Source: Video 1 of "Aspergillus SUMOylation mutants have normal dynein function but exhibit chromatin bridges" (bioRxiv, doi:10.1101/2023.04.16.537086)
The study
The authors recovered a UV-induced mutant, ubaBQ247*, with a premature stop codon in UbaB, part of the SUMO-activating enzyme. They use live imaging of SUMOylation mutants to examine nuclei, the cell cycle and intracellular transport. A. nidulans hyphae hold several nuclei in a shared cytoplasm, and compartments are separated by septa with pores.

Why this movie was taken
To follow nuclei over time in one living ubaBQ247* hypha. Histone-H1-GFP labels chromatin. NLS-DsRed labels interphase nuclei; in earlier work it spread into the cytoplasm in mitosis, when nuclear pores partly disassemble, and the edge of the spread signal was used to infer a closed septum. Display is green and magenta, overlap white; GFP is presumably green and DsRed magenta, but the paper does not state this for the video. Single panel inside a box with a grid. Each frame is a maximum projection of a deconvolved Z-series (0.2 µm steps), every 10 min for about 11 h. Clock lower right (h:min:s); scale bar 7 µm.

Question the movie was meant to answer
How do the nuclei in this mutant hypha look and behave over time, and how do the two markers change?

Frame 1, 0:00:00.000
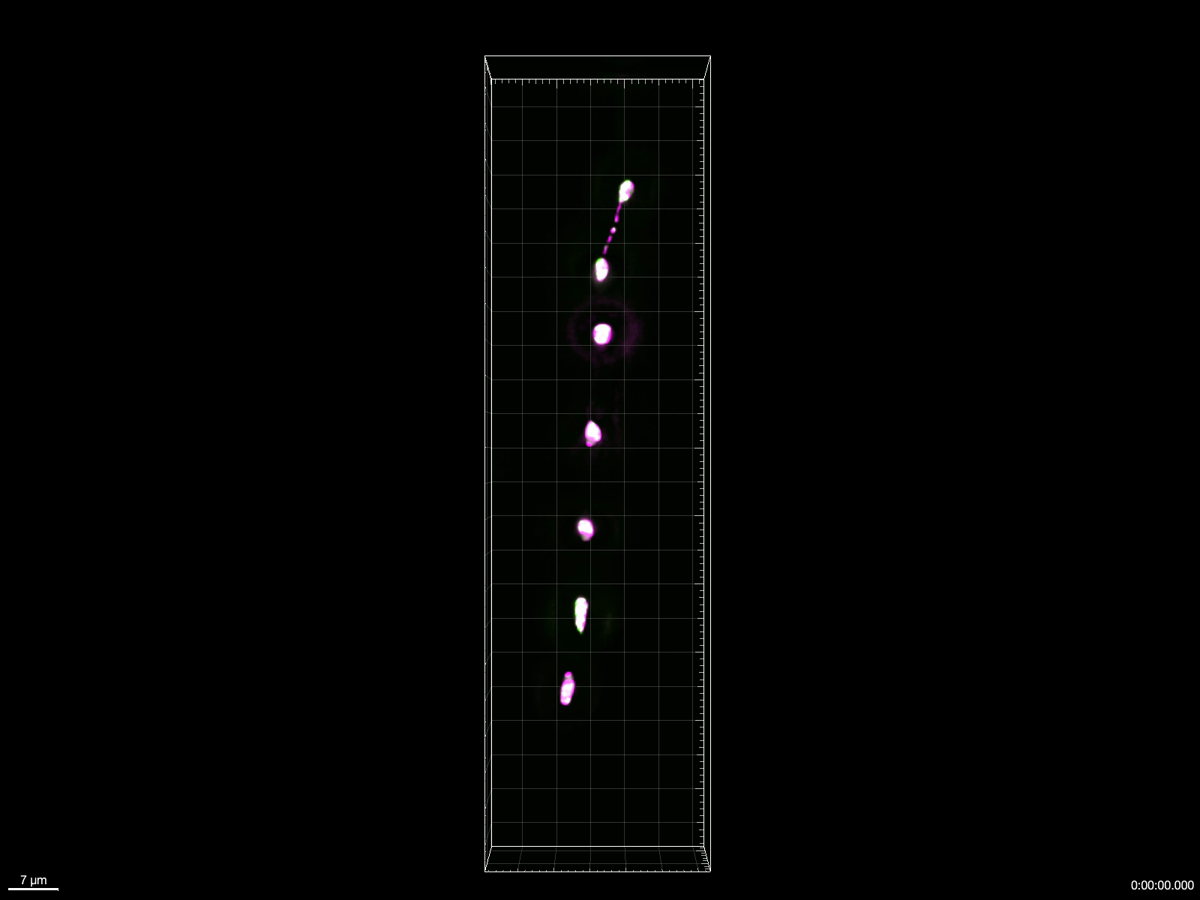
A hypha of *A. nidulans* is a tube of shared cytoplasm in which many nuclei sit in a row, and septa with pores divide the tube into compartments. UbaB is part of the enzyme that activates SUMO, the small protein tag attached to many nuclear proteins, so the truncated UbaB in this mutant should impair tagging. The experiment asks how nuclei then divide, separate and hold their contents. H1-GFP follows the chromatin, while NLS-DsRed tests import and containment: nuclei concentrate it in interphase, and in this species it escapes when pores partly disassemble in mitosis.

Seven nuclei, each a few micrometres long, now sit roughly 9–14 µm apart. All hold both markers with almost no cytoplasmic DsRed, so they appear to be in interphase with working import; the faint halo around the third is probably out-of-focus light. The two nuclei at one end of the row, however, are joined by a thin, beaded strand filled with NLS-DsRed, and faint H1-GFP beads run along it, brightest in a central one. It is therefore probably a chromatin bridge inside a tube of nuclear envelope, left by sister nuclei that did not separate cleanly. Their division precedes the movie, so that origin is inferred. Neither septa nor hyphal outline are visible.

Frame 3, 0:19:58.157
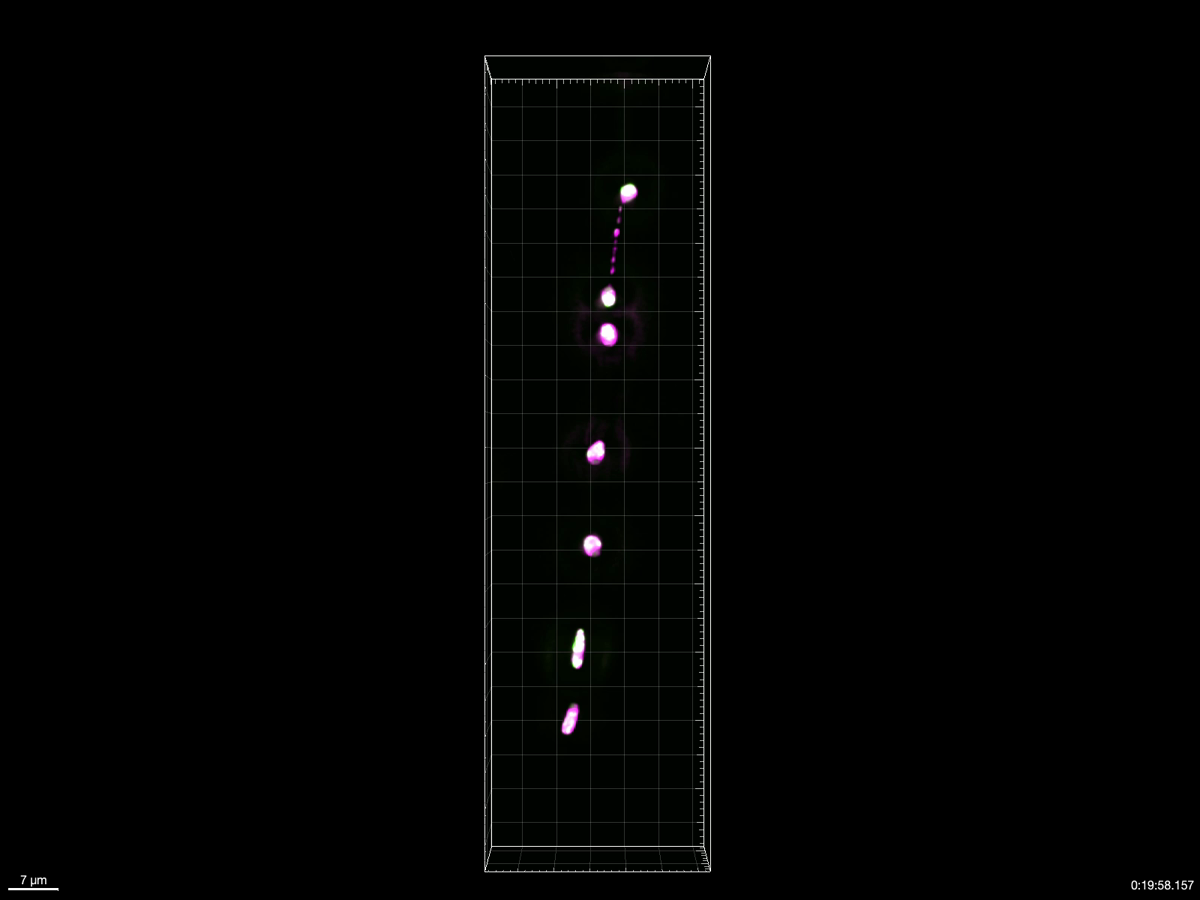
The hypha stays in interphase while its nuclei are carried along the tube: all seven still hold NLS-DsRed, and none has divided. The two leading nuclei, at the end opposite the bridge, are elongated and move about 4 µm further along. Microtubule motors and cytoplasmic flow move nuclei in *A. nidulans* hyphae, so both may contribute here, and this end probably faces the growing tip. Movement is uneven: the third nucleus advances and then falls back, while the second closes on it from about 9 to 5 µm.

The second nucleus also pulls away from its bridged partner, widening their separation from about 11 to nearly 15 µm, almost entirely in the first ten minutes. The strand lengthens and still shows NLS-DsRed beads, but a gap of roughly 2 µm now separates it from the second nucleus. It has either detached there or thinned below detection. Neither partner visibly loses DsRed, so any break probably resealed rather than leaving an open envelope.

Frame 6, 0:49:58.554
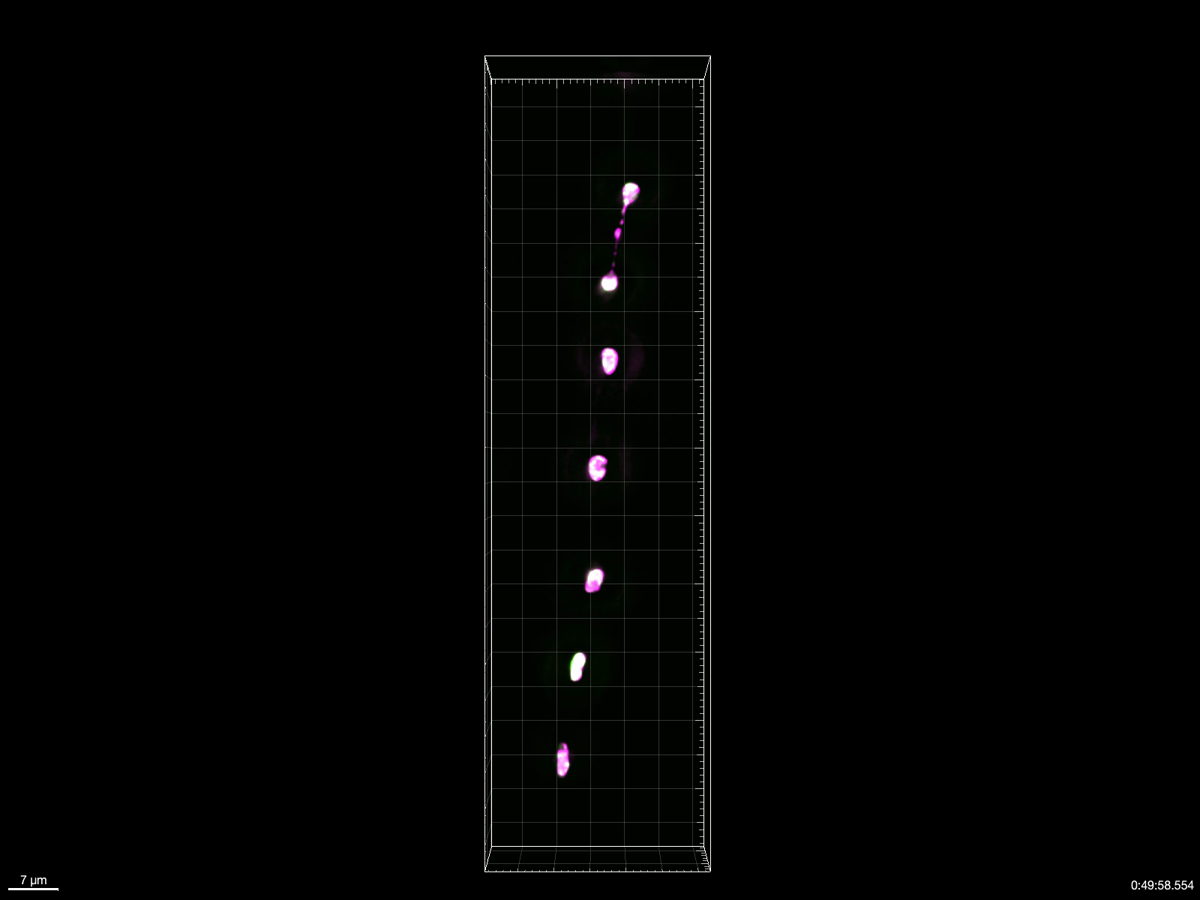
The bridge between the two rear nuclei is still continuous, and it tethers them as a flexible link. The strand again reaches the second nucleus, drawing its edge into a small NLS-DsRed cone. That makes my earlier suggestion of detachment less likely: the strand had probably thinned below detection there. The pair separates to about 16 µm, then comes back to about 13 µm within ten minutes. Elastic recoil is possible, but motors or flow could produce the same approach. The persistent central bead holds H1-GFP as well as NLS-DsRed, so chromatin and nucleoplasm are both pooled in a swelling of the tube.

Farther along, the other nuclei keep moving unevenly toward the presumed tip. The leading one travels about 5–6 µm, and the third moves away from the second, reopening their gap from 5 to about 11 µm. The leader trails a small DsRed-rich, H1-poor protrusion, perhaps nucleolus or envelope dragged behind during transport. All seven nuclei retain NLS-DsRed, so none shows signs of mitosis at these time points.

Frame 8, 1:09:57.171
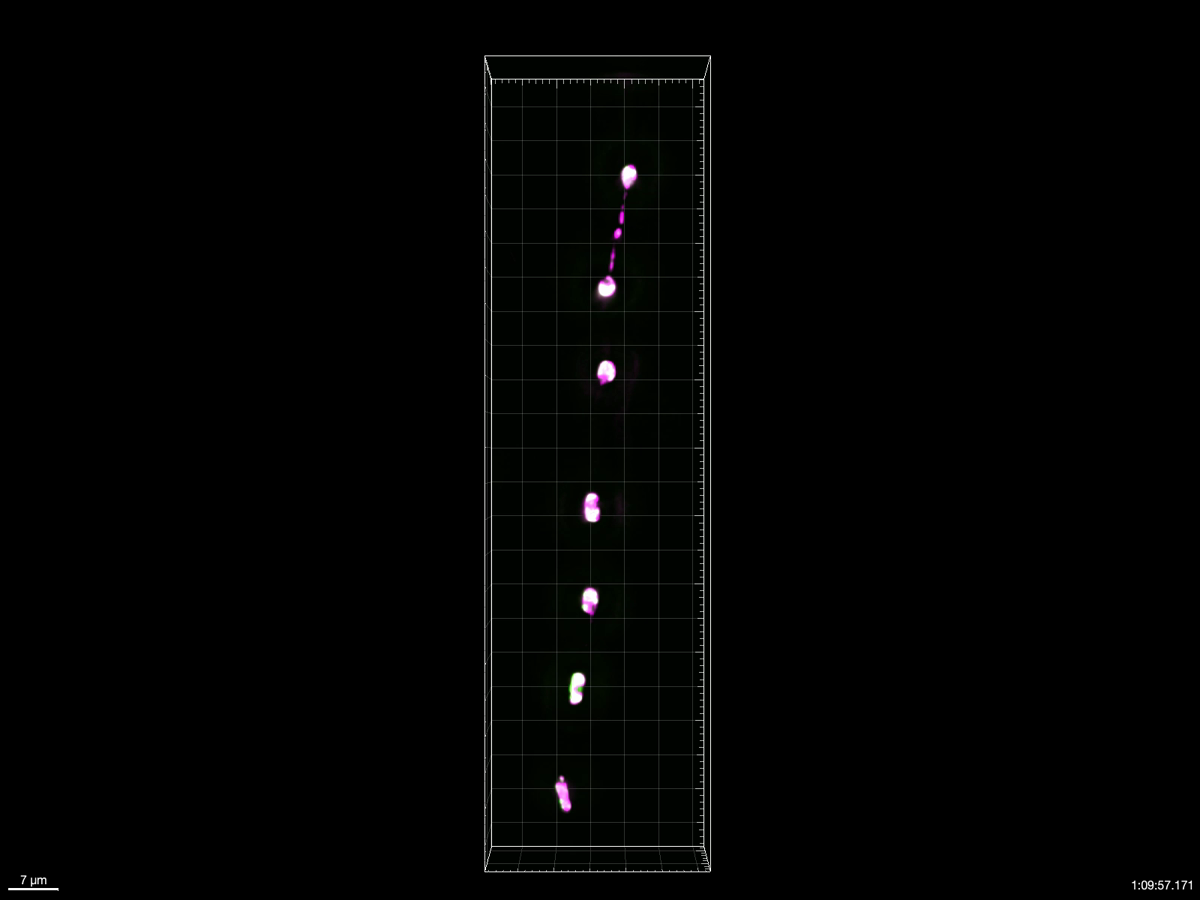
The rear bridge is still taking up movement between its two nuclei. The rearmost nucleus retreats about 2.5 µm, mostly in the first ten minutes, while its partner barely shifts, so they are again about 16 µm apart. The central bead hardly moves, so mainly the rear half of the strand lengthens; something may hold the bead, or the strand may simply stretch unevenly. In normal *A. nidulans* mitosis, the envelope pinches at two points, leaving a central compartment with the nucleolus between the daughters (PMC4492595). The bead could be a leftover of it, but it also holds the strand's brightest H1-GFP, which fits trapped chromatin better. NLS-DsRed beads have redistributed along the strand, suggesting fluid contents in a thin membrane tube.

The other five nuclei all advance toward the presumed tip, unequally: the fourth and the leader by about 5 µm, the third by only 1.5 µm, so the gap behind the fourth widens. Several show H1-poor, DsRed-rich patches, probably nucleoli. The sixth has a DsRed-poor notch, but none loses its DsRed to the cytoplasm, so interphase continues.

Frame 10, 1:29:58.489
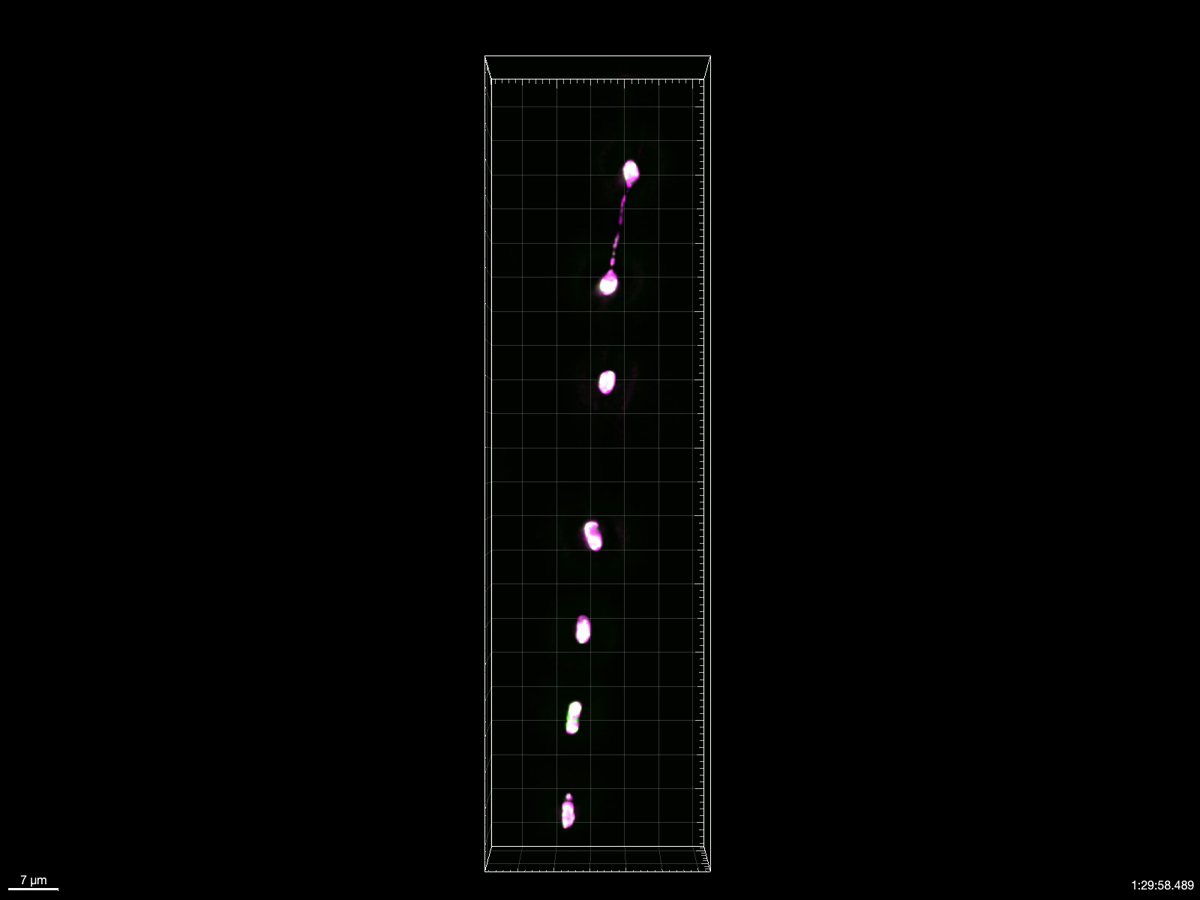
The rear nuclei now move as a tethered pair: both shift backward by about 1–2 µm, then drift forward again, staying about 16 µm apart. The rearmost briefly draws out a point on its far side as it retreats, as though pulled from there, probably by a motor. The central NLS-DsRed bead shrinks, and finer beads with clearer H1-GFP now line the strand toward the second nucleus, which keeps a DsRed-rich cone facing it. Nucleoplasm is therefore probably redistributing along the tube, perhaps into the nuclei, while the chromatin thread remains. One H1-GFP bead still lies within about 1 µm of where the central bead has been since the start, so something probably holds the bridge at that spot.

Ahead, the fourth to sixth nuclei each advance about 4 µm, but the third only 1.5 µm, widening the gap between third and fourth to roughly 21 µm. The fifth's DsRed-rich patch switches from its leading to its trailing end, suggesting that it turns during transport. The leader's trailing knob now seems to carry some H1-GFP too, so it may hold chromatin rather than only envelope or nucleolus. None has entered a visible mitosis.

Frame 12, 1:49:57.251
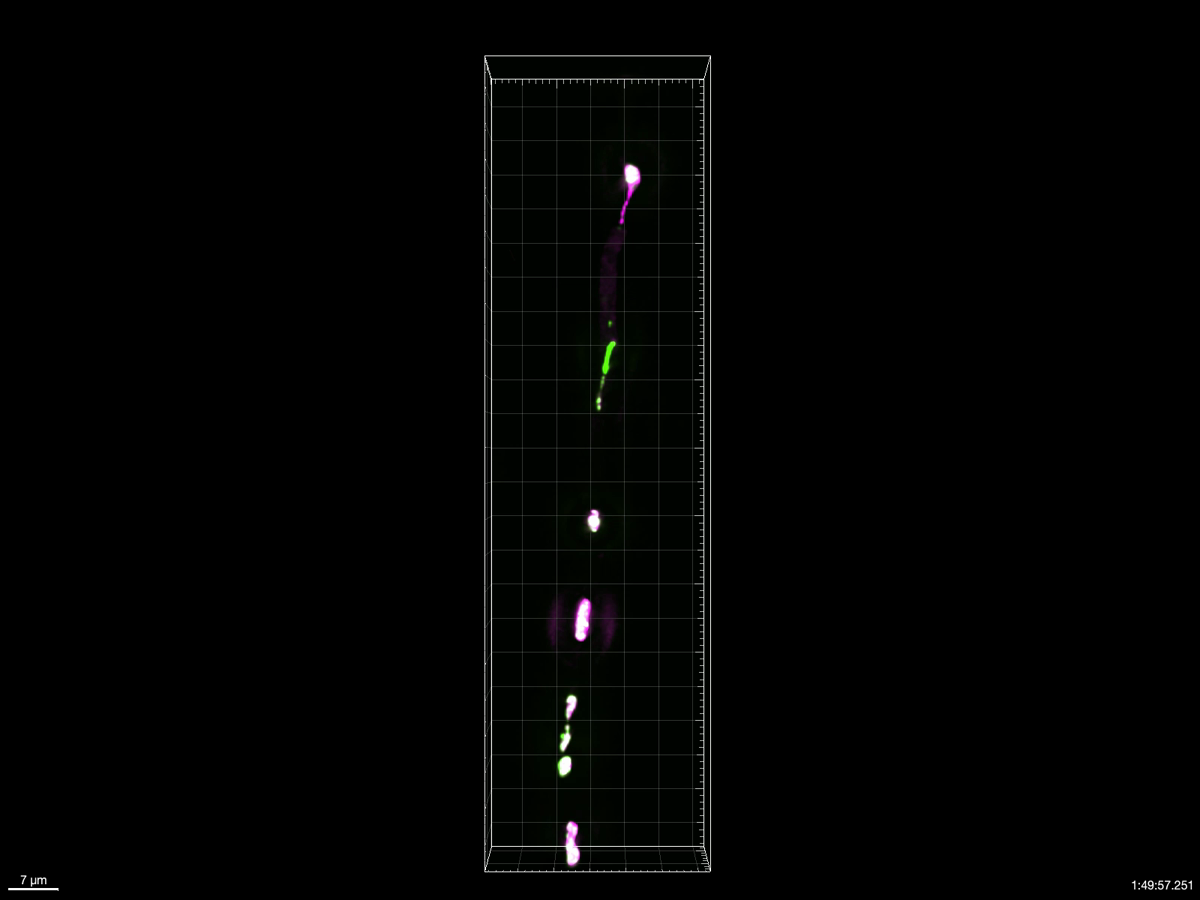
Six of the seven nuclei enter mitosis together and leave it badly. By 1:39:58 their H1-GFP chromatin has condensed and NLS-DsRed fills the cytoplasm, outlining the hypha; two show chromatin fragments between larger masses, probably lagging chromosomes. By 1:49:57 most chromatin ahead has regained NLS-DsRed, so import has resumed, but clean daughter pairs are scarce: one nucleus is small, others are lobed or in pieces. The second and third are replaced by one stretched H1-GFP mass with a beaded tail, mostly DsRed-poor, while weak DsRed lingers in the cytoplasm behind it. Possibly they became entangled, and import is late or failing there; ten-minute sampling leaves ancestry uncertain.

The rearmost nucleus stays in interphase. Spread DsRed stops sharply midway along the bridge with none detectable beyond, so a closed septum probably isolates it; NIMA kinase leaves the pores before mitosis and they close (PMC8999480). That edge lies within about 1 µm of the bridge's fixed H1-GFP bead, so the bridge probably runs through the pore. At 1:39:58 the bead still sits just inside the edge; ten minutes later the bridge's front half is gone, yet the rear nucleus keeps its DsRed. The remaining stump is therefore probably sealed, and the closing septum may have pinched or cut the bridge.

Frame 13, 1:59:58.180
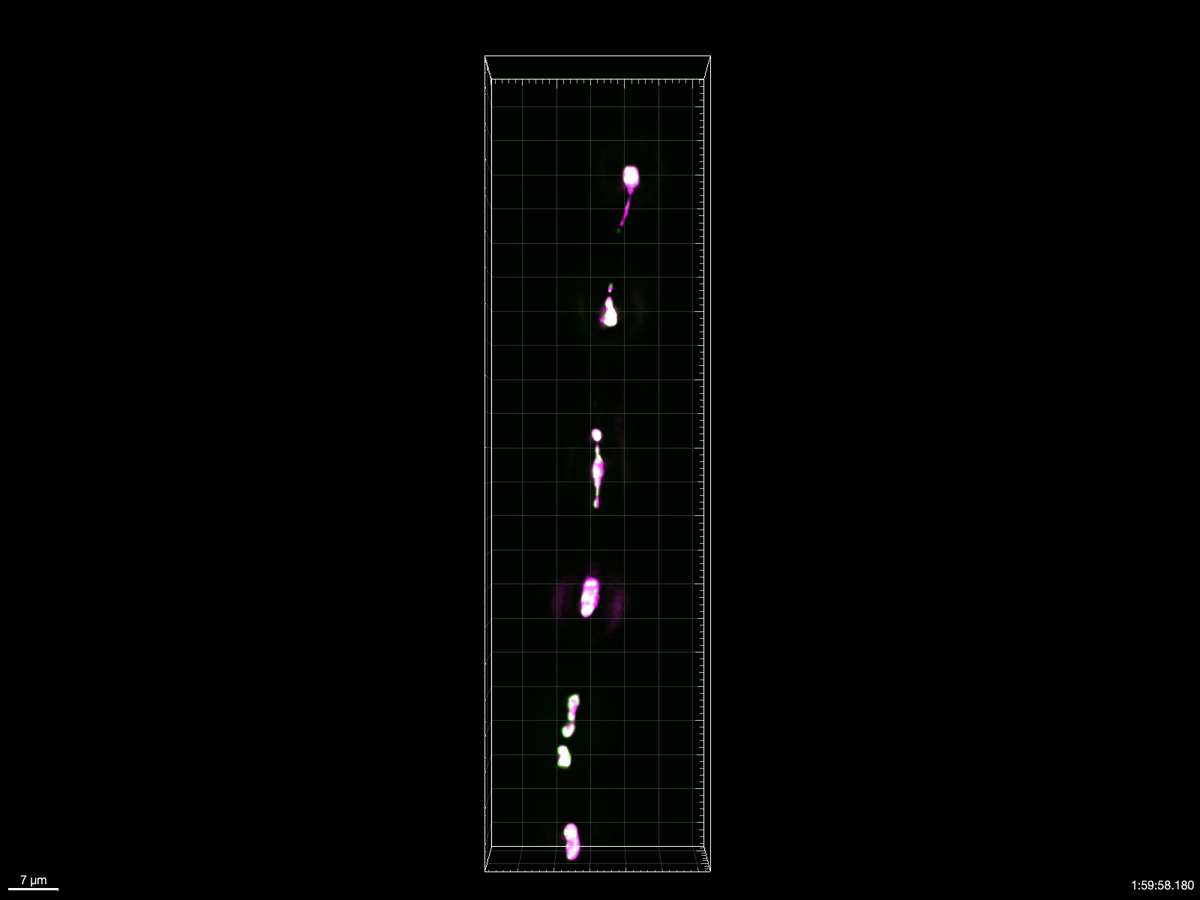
The last chromatin mass to leave mitosis has now resumed nuclear import, so it was late rather than failing. The stretched H1-GFP body next to the septum, almost empty of NLS-DsRed ten minutes ago, now holds both markers, and the lingering cytoplasmic DsRed behind it has cleared. It appears to have rounded into a teardrop and moved about 6 µm back toward the septum, its point and a small bead facing that way, as if pulled from there, probably by microtubule motors.

Ahead of it lies a beaded, spindle-like chain about 11 µm long. It may be the small fourth nucleus drawn out rearward, perhaps joined by fragments of the old tail, which suggests incompletely separated chromatin. The fragments farther ahead also rejoin or overlap. Six nuclei entered mitosis, yet only about six main bodies are visible ahead, far short of twelve; some may have left the field.

The rearmost nucleus keeps its DsRed-filled stump, with a faint H1-GFP dot just beyond its end at the inferred septum, so a remnant of the bridge's chromatin probably stays lodged there.

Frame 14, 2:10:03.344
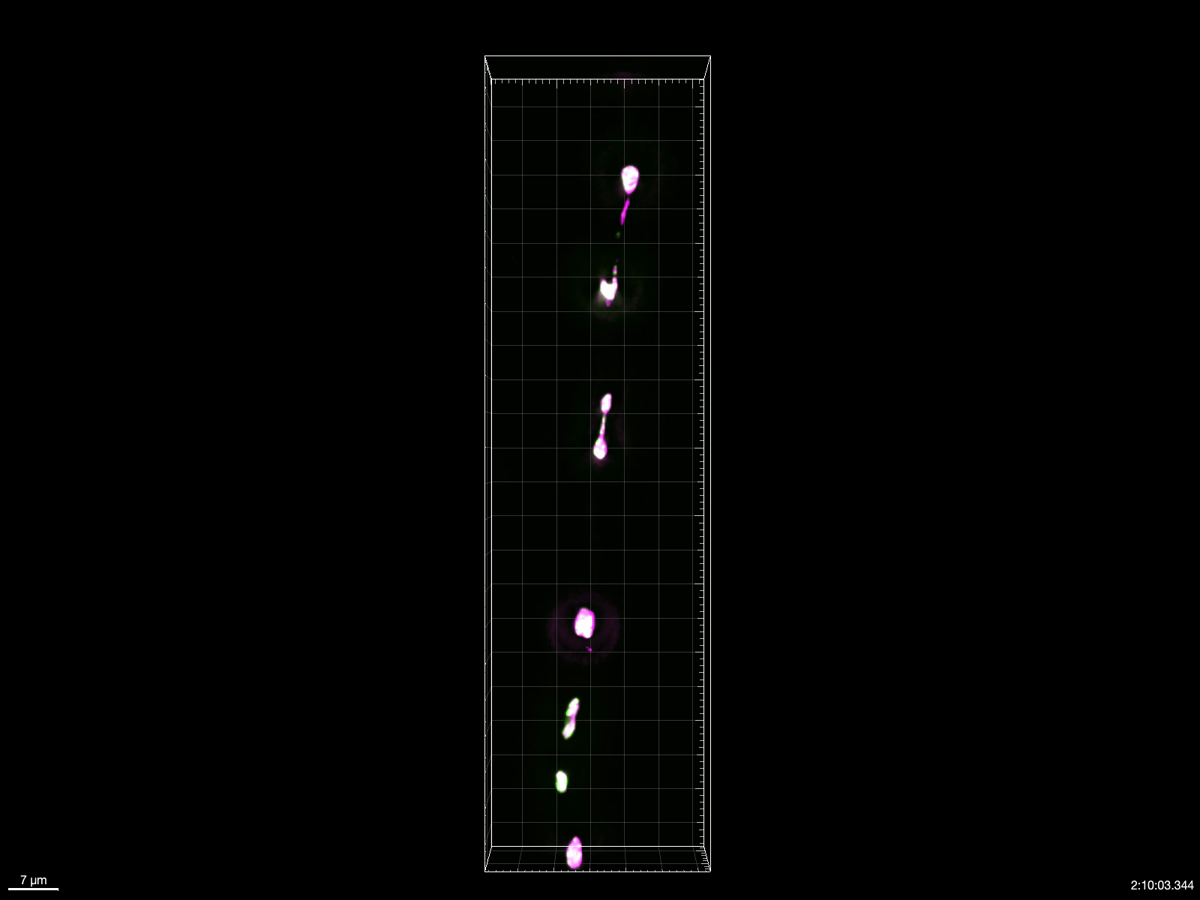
The compartment is in interphase again, with all main bodies ahead of the septum holding NLS-DsRed, but the mitosis has left nuclei still connected. The spindle-like chain has become a dumbbell: its central swelling is gone, and two unequal lobes, centred about 7 µm apart, share a thin strand carrying both H1-GFP and DsRed. This is probably a chromatin bridge in continuous envelope, with contents moved from the middle into the lobes, though ten-minute sampling cannot exclude rearranged fragments.

The dumbbell travels about 6 µm rearward while the nucleus ahead compacts and advances about 4 µm, doubling their gap to about 21 µm. Opposite movements argue against simple bulk flow and favour motors. The mass next to the septum also moves about 3 µm rearward, now notched, with one arm drawn into a beaded thread, suggesting local pulling on its envelope.

Farther ahead, two lobes now look merged, while a neighbouring H1-rich piece moves off as a separate body. The rear nucleus barely changes.

